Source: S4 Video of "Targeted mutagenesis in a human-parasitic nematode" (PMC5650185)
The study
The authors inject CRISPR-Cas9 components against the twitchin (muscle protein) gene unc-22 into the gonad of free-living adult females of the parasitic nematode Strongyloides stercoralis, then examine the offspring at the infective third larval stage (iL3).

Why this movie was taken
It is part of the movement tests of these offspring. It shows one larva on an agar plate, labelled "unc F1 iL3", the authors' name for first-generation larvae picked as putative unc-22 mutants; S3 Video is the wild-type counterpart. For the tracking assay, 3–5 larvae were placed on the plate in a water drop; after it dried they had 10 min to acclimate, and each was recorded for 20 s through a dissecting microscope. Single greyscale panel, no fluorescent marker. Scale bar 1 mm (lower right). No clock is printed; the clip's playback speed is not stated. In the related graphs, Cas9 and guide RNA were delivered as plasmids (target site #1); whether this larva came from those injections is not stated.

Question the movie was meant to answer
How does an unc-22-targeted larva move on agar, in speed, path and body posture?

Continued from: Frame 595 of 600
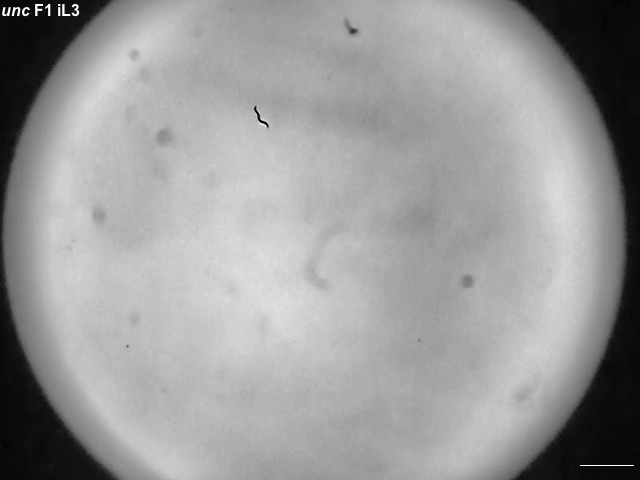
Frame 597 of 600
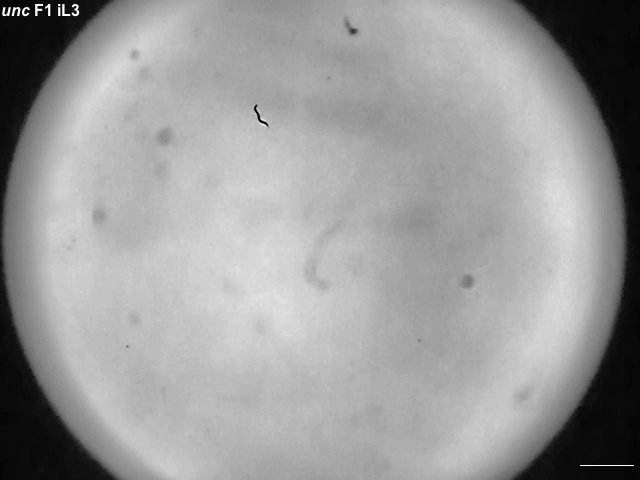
The larva is still in its run and starts another bend at the front. Over these two frames, which hold a single new camera image, the body slides about 0.02 mm along its track, as the recent pace predicts but too little to measure speed well. The leading tip turns clearly to one side, while the bends behind it keep their places on the agar.

Probably forebody muscle on that side is shortening to begin the next bend as the older ones pass toward the tail, as in the alternation that carried the run so far. The tip bends toward the same side as in the three deep turns, but so does every second bend of ordinary crawling, and a small head swing would look the same. No twitch is visible, and the interval does not change the case for or against mild or mosaic twitchin loss.

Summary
The larva crawls by alternately shortening dorsal and ventral body-wall muscle, so that bends pass tailward and push it over the agar. Each bend must also relax on time, which twitchin helps control in *C. elegans*. Times in seconds assume that 600 frames span 20 s; they hold only about 200 distinct images, ten per second. The larva began with weak reshaping, a short crawl and a pause (frames 1–37, about 0–1.2 s), then a 0.16 mm reversal (about 45–86) and a deep turn made moving forward again (to 193, 6.4 s). It ran forward, slowed (193–295, to 9.8 s), and made a second deep turn (295–415, to 13.8 s). A brief faster run, near 0.3 mm/s, led into a third turn, which closed almost to a ring and then unwound head first (415–517, to 17.2 s). All three turns bent the body to the same side. It ended with a nearly straight run of about 0.4 mm (517–595, to 19.8 s). Bends repeatedly formed, travelled and released. No twitch, paralysis or locked contraction was visible.

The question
The movie answers for this larva. It slid roughly 2.8 mm along its track (about 0.14 mm/s) but ended only about 0.85 mm from its start (about 0.04 mm/s). Its path was looping and interrupted: pauses or slow phases (frames 13, 37, 225–295), one reversal and three deep turns (115–193, 339–415, 427–517) used up much of the crawling, while the last run was efficient. Posture ranged from shallow S to nearly closed ring, with up to about 260 degrees of bend to one side. The wild-type larva in S3 Video, at the same scale and frame count, behaves very differently: it slides about 5.7 mm (0.29 mm/s), ends 5.0 mm away, never reverses or coils, and never bends by more than about 120 degrees overall. This larva is therefore slower, more interrupted and far more looping than that one, but each movie shows a single animal. One larva of unstated genotype cannot link the difference to *unc-22*, and small or fast twitches could be missed at this magnification and image rate.

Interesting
1. All three deep turns bent to the same side, and the last two followed forward crawling without a reversal. *C. elegans* deep turns are strongly biased to the ventral side (PMC5030097), so a normal circuit bias is likely; uneven editing of muscle on one side is a more speculative alternative. Wild-type *S. stercoralis* larvae also make longer, less direct paths at 37 °C, read as local search (PMC4133384), so looping itself is not proof of a defect. Compare turn rate, turn side and maximum bend in sequenced mutants, Cas9-only controls and wild type.

2. Pace along the track varied from near zero to about 0.3 mm/s, and the brief peak matched the wild-type larva's average. Variable motor drive is therefore more likely than a fixed muscle limit, with moderate confidence because distances are short. Record longer at higher magnification, and image muscle calcium if a reporter can be expressed.

3. Bends on both sides released in order, and even the one-sided coils unwound from front to back, so relaxation works over much of the body. Editing could be absent, mosaic or mild in effect; equally, twitchin loss may leave slow crawling largely intact. Confidence is low. Genotype the filmed larva, stain for twitchin, and test swimming and nicotine-induced twitching.

